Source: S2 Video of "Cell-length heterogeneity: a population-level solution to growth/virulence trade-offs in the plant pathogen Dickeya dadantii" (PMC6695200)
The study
The authors examine cell length in clonal populations of D. dadantii, a soft rot bacterium, infecting potato tubers. They call cells shorter than 10 µm short cells and cells longer than 10 µm filamentous cells, and compare the two types.

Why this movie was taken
It follows filamentous cells after exposure to freestanding water. Bacteria were grown on a cut potato tuber without freestanding water for 24 h, then 2 ml of sterile distilled water was added to the surface. After another 24 h, remaining filamentous cells were collected from the surface centre of the infected tuber and placed on an agarose pad on a microscope slide for time-lapse imaging. Single greyscale panel, apparently transmitted light, with no fluorescent marker visible. The strain is not stated for this movie (probably wild type 3937). A red arrow in the opening frame points to one long, thread-like cell; the text does not explain it. The dark curved edges at right and bottom are not identified. No clock, frame interval or scale bar is given; about 41 distinct images.

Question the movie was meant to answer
What, if anything, happens to individual filamentous cells over time after exposure to freestanding water?

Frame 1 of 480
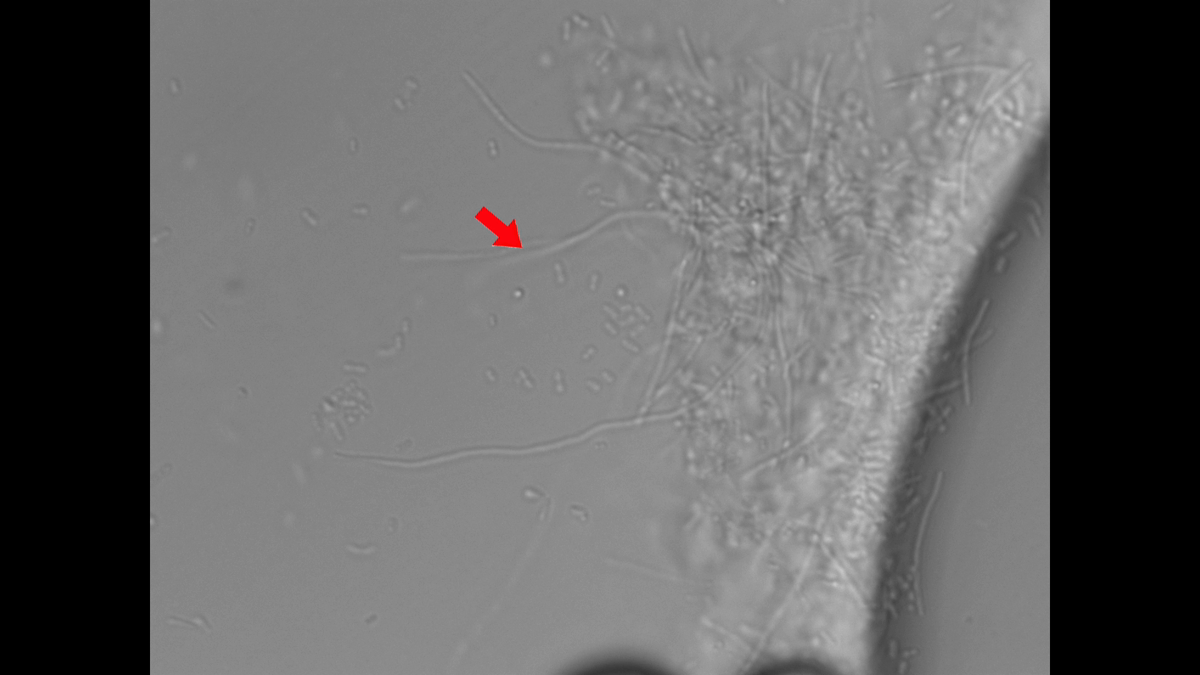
Dickeya dadantii is a rod-shaped, Gram-negative bacterium that rots potato by secreting pectinases, which dissolve the glue between plant cells. In related rods, a growing cell elongates, copies its chromosome, and assembles an FtsZ ring that builds a septum at midcell. A filament forms when elongation continues while septation is held back, and it generally keeps many chromosome copies in one shared envelope. These cells filamented on tuber tissue without freestanding water, then spent 24 h under added water, which probably diluted solutes and lowered external osmolarity. The movie asks whether the remaining filaments stay long, keep elongating, lyse, or resume division into short cells.

The population is now mixed. Short rods lie singly, in end-to-end pairs and in a small cluster, so some are probably dividing or newly divided. Several filaments, including the arrowed one, reach out of a dense mass of cells and probably tuber material, and their exposed lengths are roughly 15 to 25 times that of a short rod. A second filament probably lies against the outer part of the arrowed one and runs on past its blurred tip, so the two together look like one longer thread. The outlines are smooth and continuous, with no clear constrictions, so division is not evident at this resolution, although fine septa could go unseen. Nothing here yet shows whether the nearby short rods came from filaments or were collected alongside them.

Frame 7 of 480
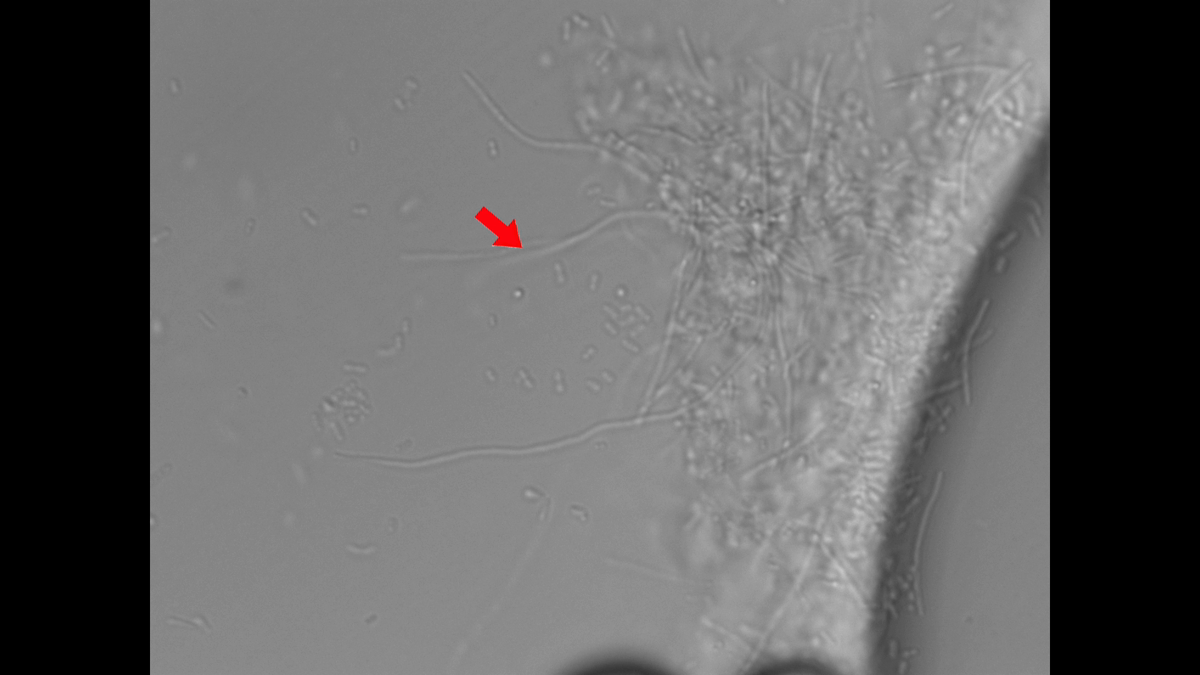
The filaments show no growth, division or lysis over this interval. The arrowed cell and the other long filaments projecting from the mass keep the same length, curvature and smooth outline, and the short rods beside them keep their number and positions.

This stasis says nothing about physiology, because the same image is simply being held and no new moment has been recorded. It therefore cannot be read as arrested elongation, a continuing block on septation, or loss of swimming. What it does provide is a baseline: if the filaments resume division, constrictions should appear along a cell that is continuous now, and if they lyse, an intact outline should fade or collapse.

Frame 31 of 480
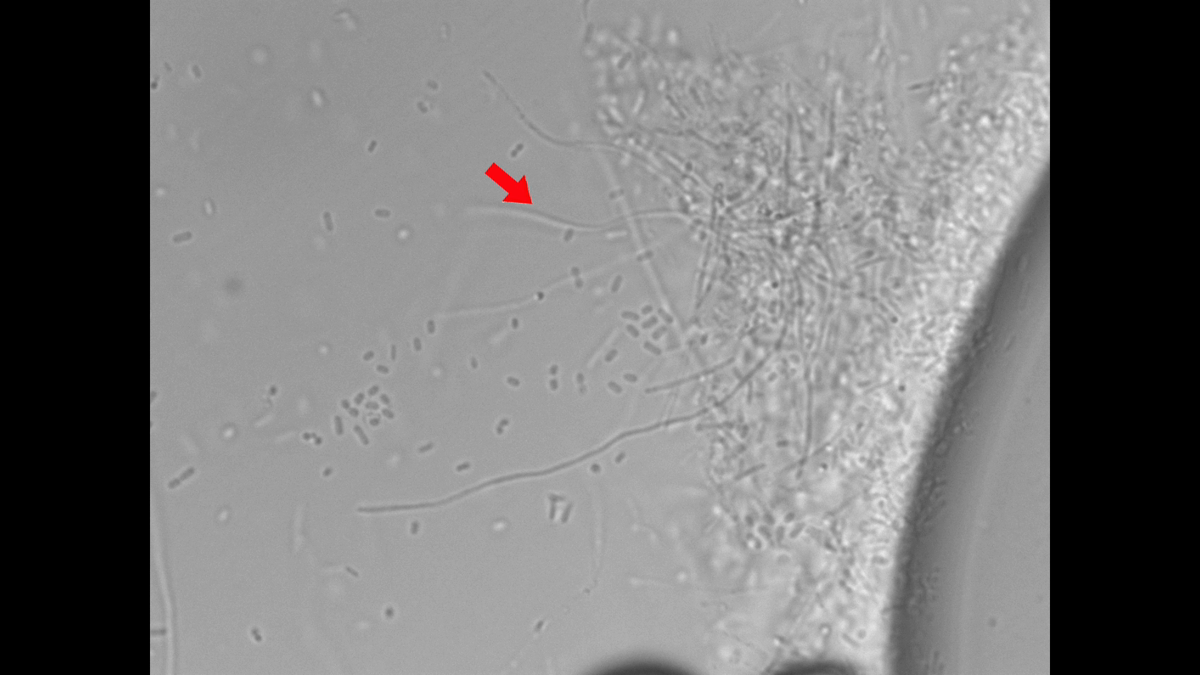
The filaments have shifted position, but none has clearly divided or lysed. The arrowed cell stays anchored in the dense mass while its free part bends to a new course, and the long filament farther down swings the other way at about its former length. Most neighbouring short rods, including both loose groups, keep their arrangement, so the filaments moved relative to them. Slight flow, settling on the pad or pushing by growing cells in the mass could bend such long, flexible cells; flagellar activity is possible but not shown.

The arrowed thread looks shorter, but this is not fission: the filament that probably lay along its outer part is no longer there, and the arrowed cell's own end fades out of focus. The uppermost filament now has a faintly beaded stretch near its free end, possibly early septation, though the focus change could have revealed existing septa. More short rods and end-to-end pairs are distinct, probably partly for the same reason, so their apparent increase does not yet show that filaments produced them.

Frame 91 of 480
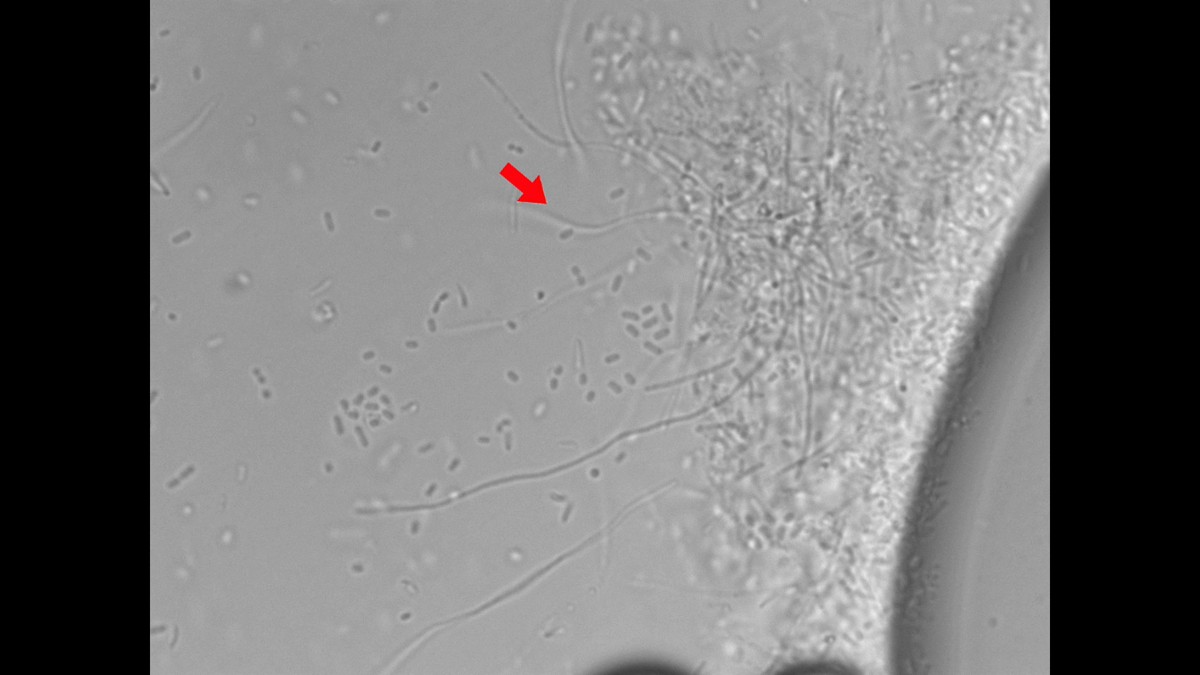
The arrowed filament behaves as a flexible, tethered thread: its root stays in the mass while its free part swings toward the short rods, then returns close to its earlier course by the current frame. This reversal favours passive bending in moving fluid over lasting displacement by cell growth, although flagellar activity remains possible. Its tip is still out of focus, so its length cannot be judged.

Other filaments are not anchored. The broad, blurred one crossing in front of the mass has gone, others appeared and left at the far side, and new ones now lie above and below the arrowed cell. They arrive at full length, so they travel in a liquid layer. Drift is more likely than swimming: in the study's companion recording of tuber cells suspended in water, filaments mostly stay in place while many short rods move about, although those cells were collected earlier in infection.

No filament visibly divides or lyses. The uppermost filament's beading has not deepened into constrictions, weakening the septation reading. Both rod clusters barely change, so either little time has passed or the rods are not growing on this pad, and the new rods and the three-cell chain more likely arrived than were born here.

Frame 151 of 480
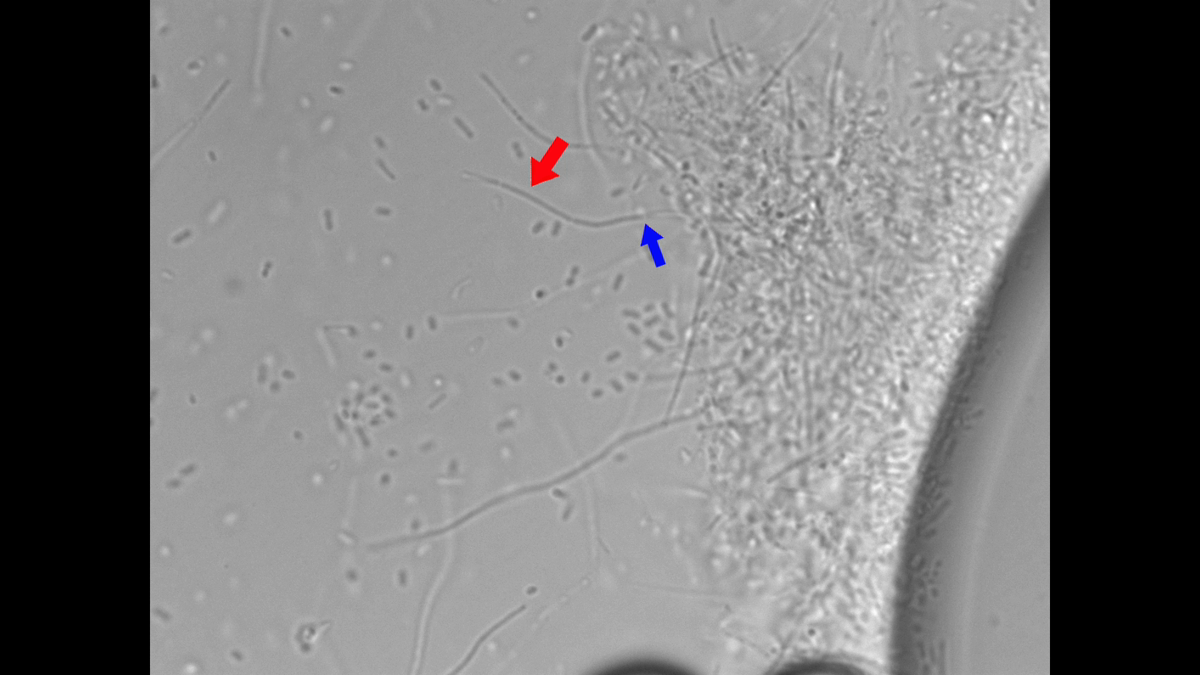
The arrowed filament is probably dividing near its base. Its outer part swings toward the short rods and back, but the bend is concentrated in a kink just outside the mass, where a second arrow now points. This refines my earlier picture of a uniformly flexible thread: a local hinge suggests the envelope is weakened or narrowed there, as expected when a septum has formed and the daughters are joined only by a little remaining wall. A faint pale break at the same place in both positions supports this, although a change of focus or two overlapping cells could mimic it.

The outer part remains attached or closely apposed, so separation is not shown. Its tip is now in focus, and the outer part measures roughly 12 to 13 rod lengths, about the same as earlier in the movie. It has therefore not measurably elongated, and separation here would release another filament rather than a short cell.

The two rod clusters show no clear growth, while other filaments pass through, probably drifting.

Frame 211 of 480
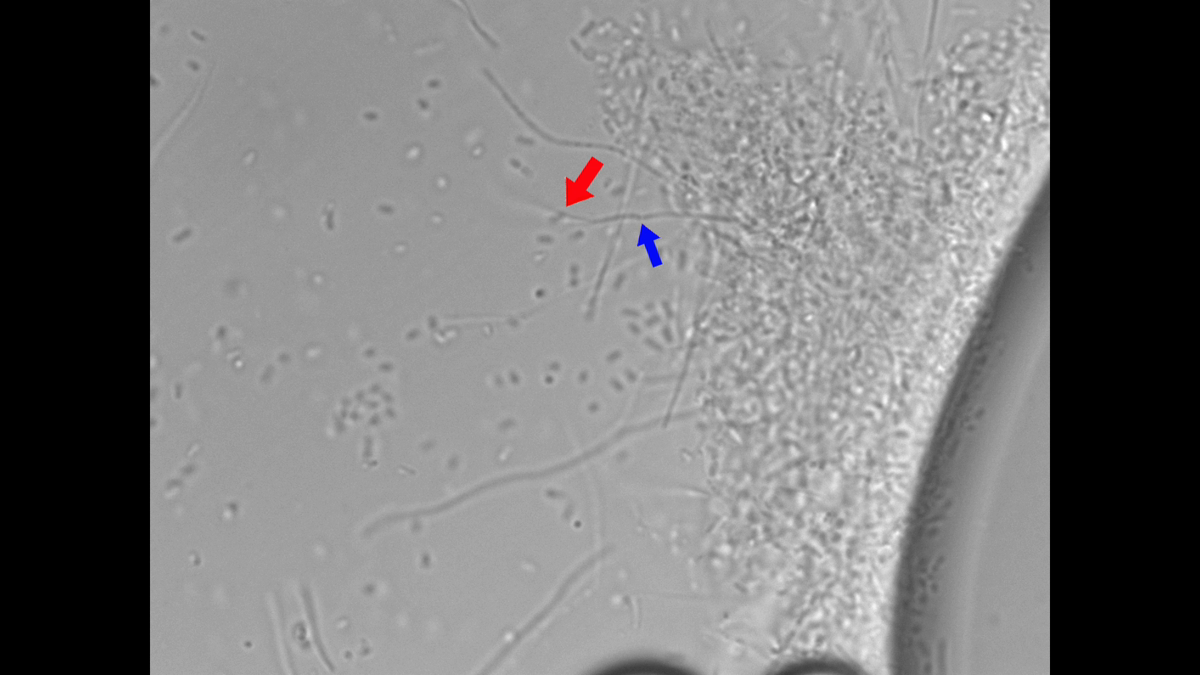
The arrowed filament is still joined, but a narrow pale break now crosses it at the second-arrowed site, so a septum there is the likeliest reading. Its free part swings down toward the short rods, then comes back until the filament lies almost straight, and the stretch next to the mass comes into focus with it. The dark outline is interrupted at the same place in both positions, as it was before, which makes a chance overlap or a focus effect less likely than a fixed feature of the cell. The downward bend is a smooth curve here rather than a sharp hinge, so some stiffness remains across the site. In Escherichia coli, amidases split the wall shared by developing daughters, and mutants that cannot activate them stay as chains of unseparated cells (PMC5533458), so a cell can be septated and still hang together. Here no daughter has been released.

The outer end again fades out of focus, so its apparent shortening is not evidence of fission. A loose filament has arrived, probably by drifting, and lies across the arrowed cell, where it could push on it. The large lower filament keeps its length, and the rod clusters show no clear growth, so movement still outpaces growth.

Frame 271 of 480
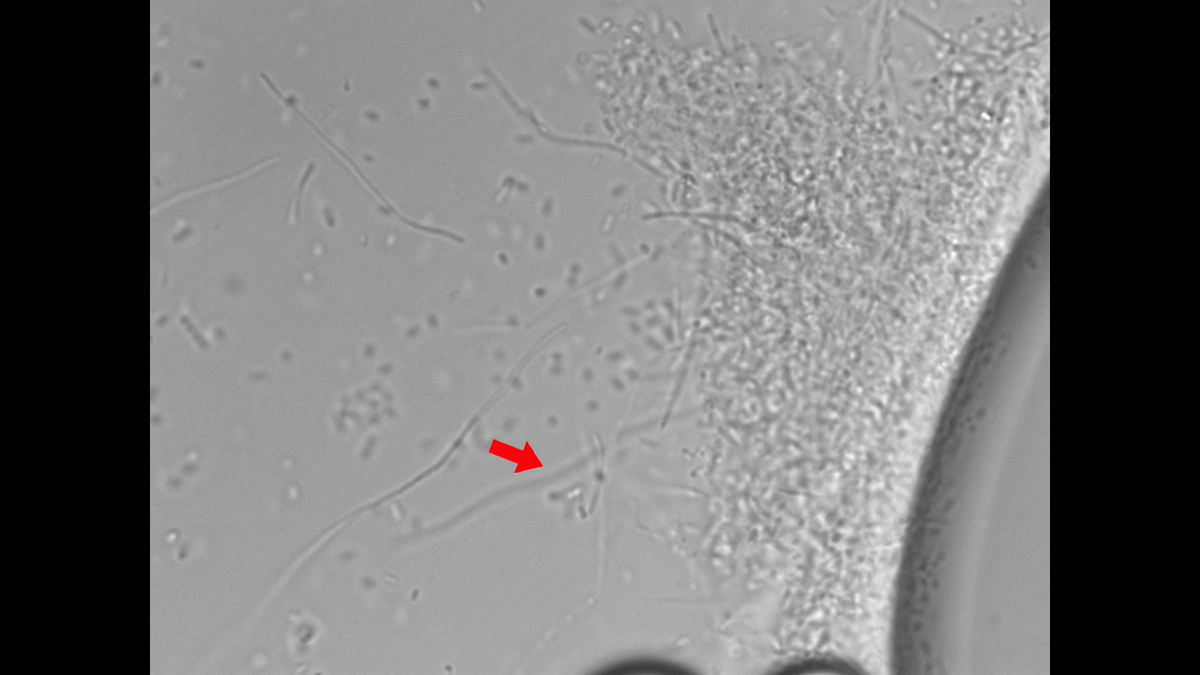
The arrowed filament has now divided in two at the second-arrowed site. The part rooted in the mass ends there abruptly, in focus, and stays that way through the current frame, while the outer part has gone. The cell parted exactly where the pale break crossed it while it was still joined, so a septum had probably closed there, with the daughters held by a last bridge of wall until hydrolases, moving fluid or a passing cell parted them.

The rooted part keeps a dark, smooth outline with no sign of lysis, which favours division over rupture, though mechanical breakage cannot be excluded. Separation took a single step between recorded images, whereas the joined but interrupted state lasted through several. The outer part was carried off, probably by drift, and I cannot match it to any filament now in view. It was still filament-sized, so this division shortens a filament without yet making short rods.

A new arrow marks the large lower filament, which has blurred and may have a gap beside a crossing cell, so its division is unproven.

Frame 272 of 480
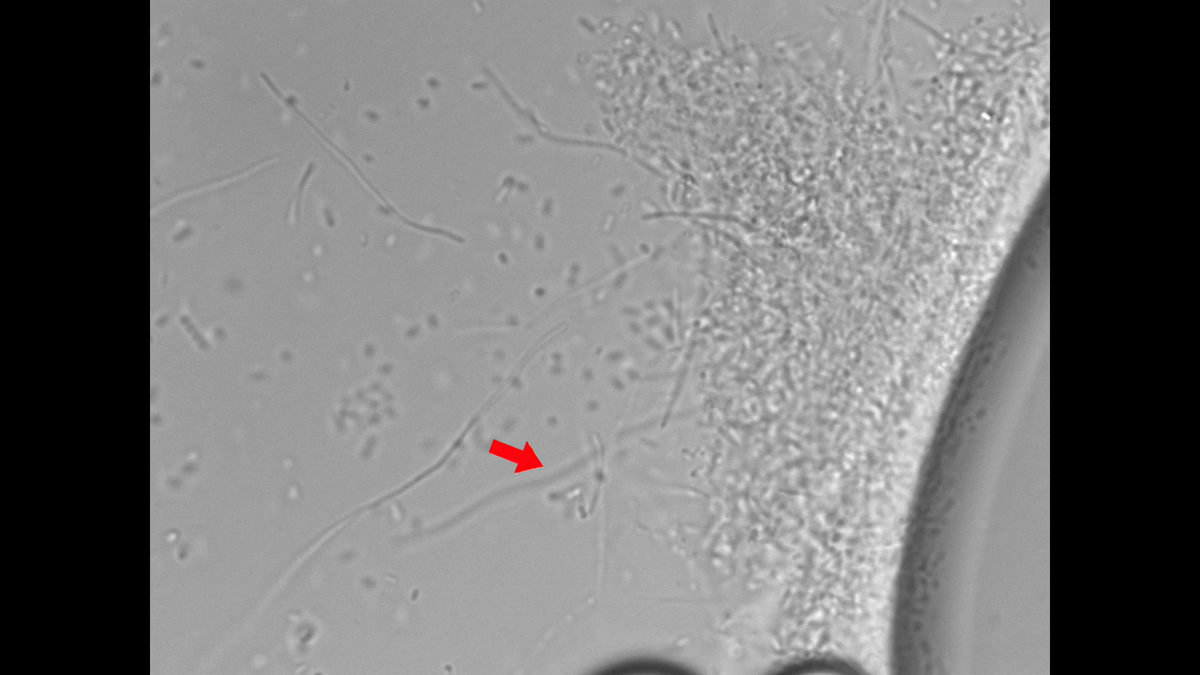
The bacteria did not visibly change over this interval, because the same image is held for another frame. The rooted daughter of the divided filament keeps its blunt end and dark outline, the newly arrowed filament keeps its course, and the short rods hold their places. This adds no independent evidence that the rooted daughter is stable, and no evidence that growth or division has stopped.

The arrowed filament's state therefore remains open. Its faint interruption lies where thinner cells cross it and it is itself out of focus, so a septum cannot be told from overlap. If it is dividing there, the two parts should later bend or move independently, leaving new ends that stay distinct once the crossing cells leave; a single filament should come back into focus unbroken.

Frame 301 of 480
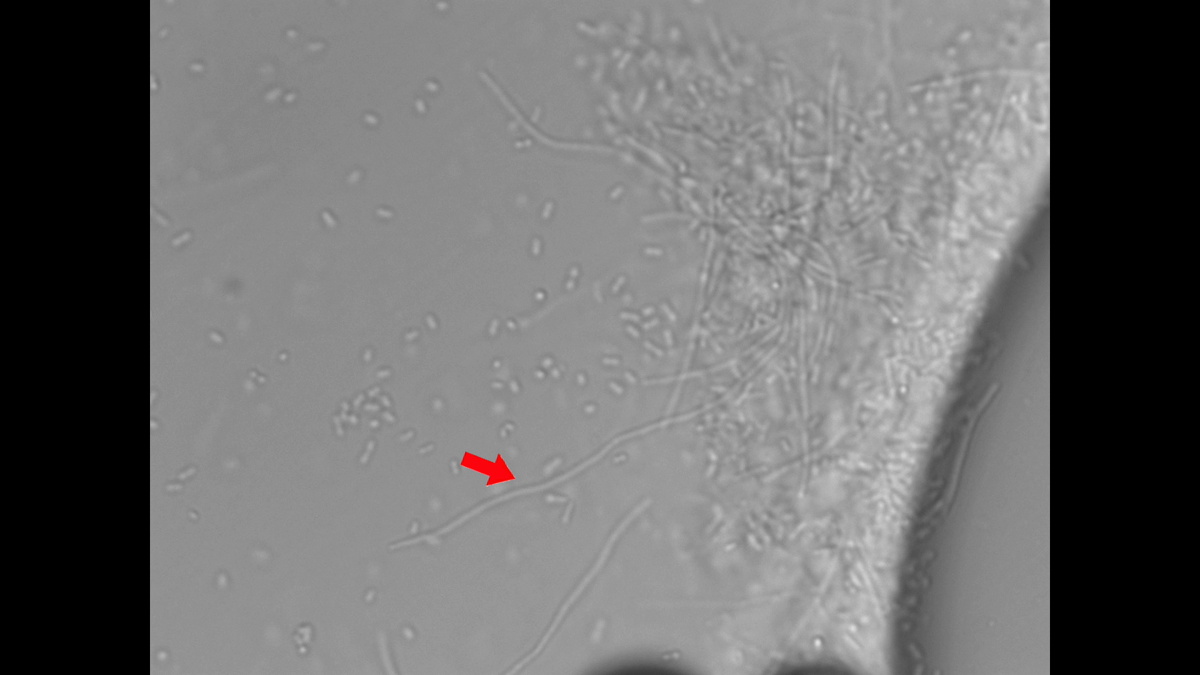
The arrowed filament is still one cell along its visible length, so it has not yet separated here. The thin cells that crossed it have left, and in focus it runs unbroken from the mass past the arrow to its free end; the gap I suspected earlier was therefore overlap and blur. It bends gently at the arrow and nearer the mass. Either bend could mark a developing septum, but neither shows a clear constriction, and a flexible cell can curve this way without dividing.

The focus has moved to a deeper or shallower layer, which reveals many filaments bundled with short rods inside the mass. These were probably there already, and entanglement with them would explain how the arrowed cell stays anchored. The rooted daughter from the earlier division remains as a faint, blurred stub. Loose filaments have left and another has entered, while the short-rod clusters show no clear growth, so these changes look like transport rather than births.

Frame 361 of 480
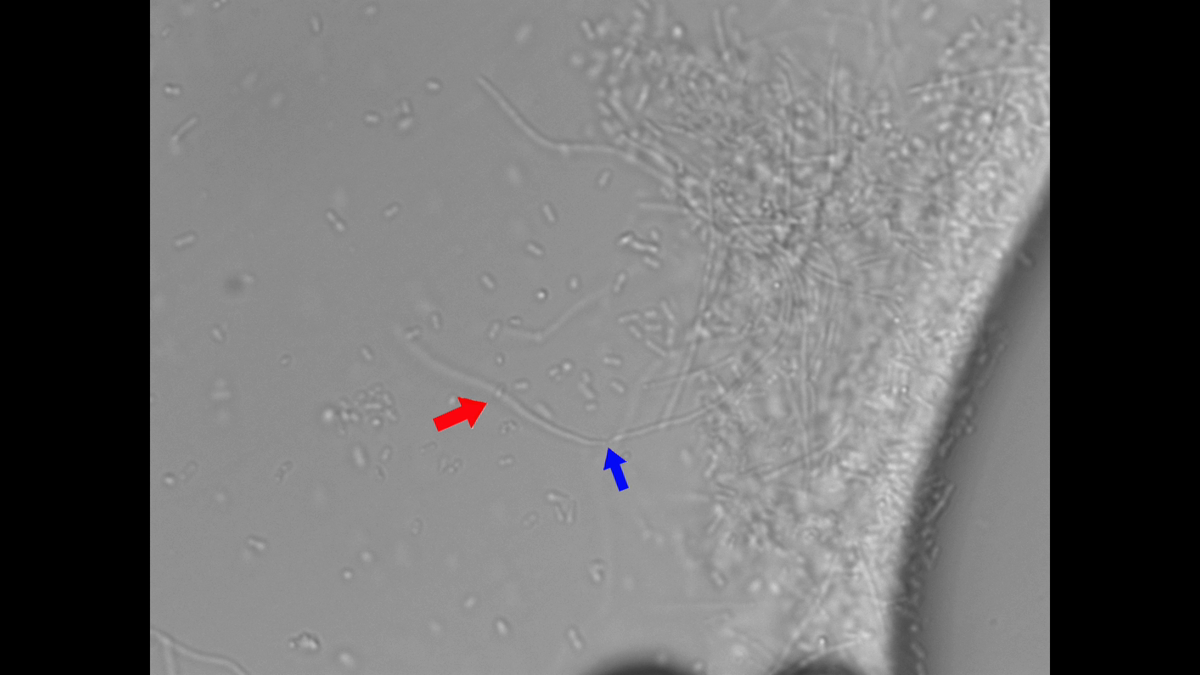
The second arrowed filament is probably now jointed at a division site, the bend nearer the mass. It held its shape for most of the interval, but a fine break appeared across it at that bend, marked by a second arrow, while the cell still lay along its old course. Then its outer part swung up toward the short rods while the rooted part kept its course, turning a shallow bend into a sharp angle the opposite way. A continuous envelope under side flow should curve more evenly, so pivoting at one point suggests a closed septum, with the daughters joined by the last uncleaved wall. The break is now plainer and sits at the pivot, although a faint filament passes close to the same spot.

The first filament carried a similar break before it parted, so this reading is stronger than my last note allowed. The halves still touch, and separation is not shown. The outer part keeps roughly its former length, about 15 rods, so release would again yield a filament. Neither part shows lysis, and the short-rod clusters show no clear growth.

